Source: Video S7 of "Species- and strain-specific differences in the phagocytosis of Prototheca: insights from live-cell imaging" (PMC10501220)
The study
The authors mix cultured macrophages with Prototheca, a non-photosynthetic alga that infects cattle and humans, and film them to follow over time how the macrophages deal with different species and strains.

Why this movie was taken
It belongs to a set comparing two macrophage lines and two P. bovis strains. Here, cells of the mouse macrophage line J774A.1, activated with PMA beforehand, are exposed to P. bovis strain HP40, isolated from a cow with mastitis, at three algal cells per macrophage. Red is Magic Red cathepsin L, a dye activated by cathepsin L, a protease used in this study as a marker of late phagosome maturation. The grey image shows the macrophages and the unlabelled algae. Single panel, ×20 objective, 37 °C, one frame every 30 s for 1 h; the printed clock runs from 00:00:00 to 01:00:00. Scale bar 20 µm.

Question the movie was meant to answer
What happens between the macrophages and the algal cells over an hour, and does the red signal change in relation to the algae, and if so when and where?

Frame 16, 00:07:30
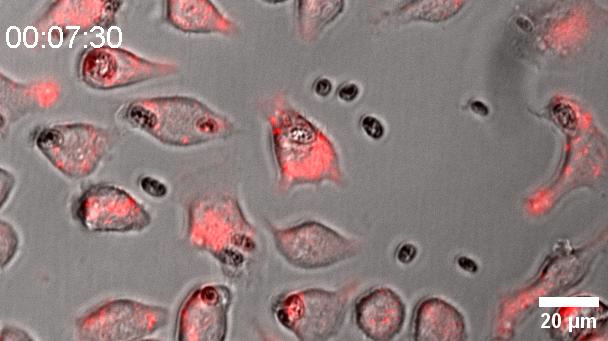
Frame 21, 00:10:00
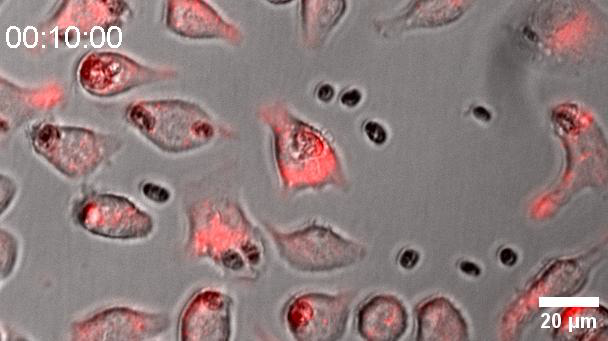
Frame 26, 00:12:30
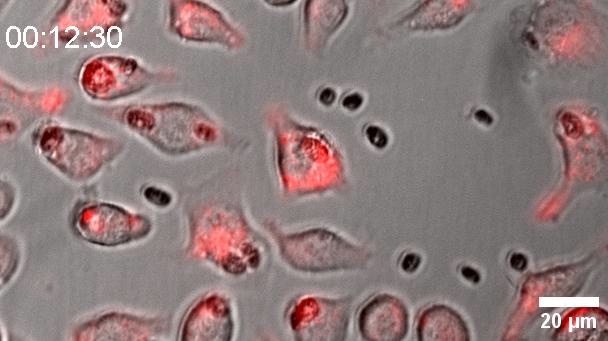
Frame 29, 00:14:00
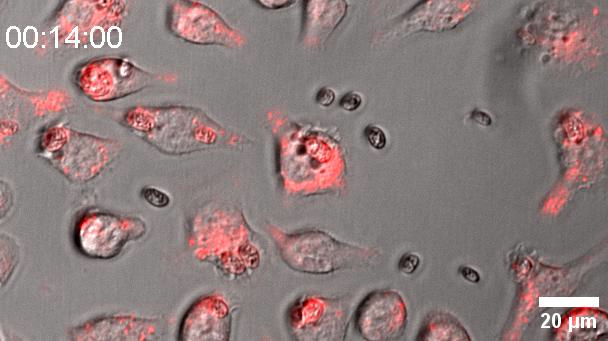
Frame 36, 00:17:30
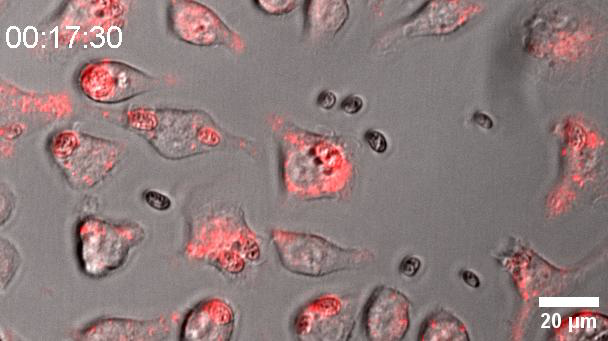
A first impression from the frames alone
A macrophage leaves an adjacent alga alone for over 10 min, and a more distant neighbour takes it. Frames: the alga settles at 00:06:30 almost against the small lower-left macrophage and stays within a few micrometres of it until about 00:18:00. That cell changes shape repeatedly and carries Magic Red, yet makes no cup or pull. The cell left of centre, already holding two algae and initially about 8-9 µm away, then draws this alga in by 00:22:00. The small macrophage shows no clear catch in the whole hour. Inference: proximity and free capacity do not predict uptake; a prior meal may prime a cell, or the small cell may lack receptors, filopodia or health. It refines the notes' idea that contact alone limits uptake.

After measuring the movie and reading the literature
An alga left untouched, then pulled by a neighbour
In one event, a macrophage with an alga beside it drew its edge back without visibly holding it, and about eleven minutes later a neighbour that had become the nearer cell only in the last minutes pulled the alga in.

An alga lands beside a small macrophage at 06:30. That cell does nothing visible to it, and about eleven minutes later the spread cell to its right, already holding two algae, pulls it in. This one sequence is real. What it means is not settled: the deciding tests, a membrane label, a viability or receptor stain, and a capture rate pooled over movies, were not available or not run.

The first reader is right about the early part. By dark-edge distance the small macrophage was the nearer in 18 of 22 frames before the pull. But it drew back: its gap grew from 4.0 to 7.8 µm, and in the last three frames before the pull the neighbour was nearer, by a small margin. The alga then jumped 1.6 µm in 30 s toward the neighbour, whose faint edge lay close by. That this membrane made the catch is inference. A passing touch with the small cell at frame 14 is possible, because the alga overlapped it while still out of focus.

My preferred reading, about 60% and for this event only, is that the small cell missed and withdrew while the other reached. In support, two of two cells followed with algae beside them took these within about 4-6 minutes, though only one was empty. The paper's closure time after contact is about 3.5 minutes.

Several things count against a simple contact rule. In Video S9 an alga stayed at or nearly against a cell for about 35 minutes untaken. In another S9 scene an alga lay just under a round cell and the loaded neighbour took it, a close repeat. In a third, the cell with the reaching arm won, with no alga seen in it before. And of eight late captures seen by eye in the main movie, six were by loaded cells. So spare capacity plainly is not what decides, as the first reader said. But the six come from two spread, well-placed cells, so a meal's priming effect cannot be separated from shape and position. Empty cells are common in any case: about 40% in an hour (Fig. 3B).

The source passages I read do not discuss neighbours or distance; Figs S1 and S2 were unreadable. The kind of event is known: Candida detached from one macrophage and was eaten by a neighbour, and macrophages differ in susceptibility to Salmonella. What is left is one further instance, with Prototheca and with first contact unproven.

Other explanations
A. The small cell is poorly phagocytic or unwell (20%; can combine with the best explanation). For: thick, irregular, empty at the end; S9 has an alga left beside a cell for about 35 min. Against: it keeps moving and keeps its red signal. About 40% of J774A.1 cells take no alga in an hour (Fig. 3B), so one empty cell is ordinary. No viability or receptor test exists.
B. A prior meal primes the neighbour (12%). For, by eye: of 8 late captures seen in this movie (after about 18 min), 6 were by cells already holding algae (2 cells only: the neighbour twice, the central cell about four times), 1 by an apparently empty cell (alga B), 1 by a cell of unknown load. S9's round-cell scene also favours the loaded cell. Against: only two cells supply the six, both spread and near free algae, so load, shape and position are confounded; in the other S9 scene the capturing cell had no visible alga.
C. Passive drift (3%). Against: a 1.6 µm jump in 30 s toward one cell. For: residual motion after one drift correction.
D. The alga rolled off above the small cell without sticking at frame 14 (part of the best explanation).

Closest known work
Nearest: PMC3305454 (passages opened), J774.1 macrophages with Candida albicans: 66% of efg1 mutant cells were eventually engulfed by neighbouring phagocytes after detaching from the first macrophage. Same: one macrophage fails, a neighbour takes the target. Differs: there contact was established; here it is unproven. Left as new: only that one such hand-over is seen with Prototheca.
PMC3427505 (passages opened): macrophages differ in susceptibility to Salmonella and infection alters later infection rate. Same questions of heterogeneity and load, with numbers; bacteria and modelling.
PMC6032007 (abstract opening only): filopodia and target capture.
PMC4238376 (word search only, no match): staged Candida parapsilosis uptake.

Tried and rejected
Focus reset as cause of the pull: rejected (reset at frames 28-29, pull at 37). Stage drift as cause: unlikely, with the residual stated above. Pooled capture rate against distance: attempted on six algae in the main movie; A and E clean, B usable but its nearest object switches between cells, F lost after six frames, C and D invalid (halo or shading). No rate is claimed. S9's red is blank from frame 79, so red was not used to judge load there. Corrected from my first draft: one of the two quick-eating cells in a check was not empty, and the S9 alga left beside a cell had been omitted.

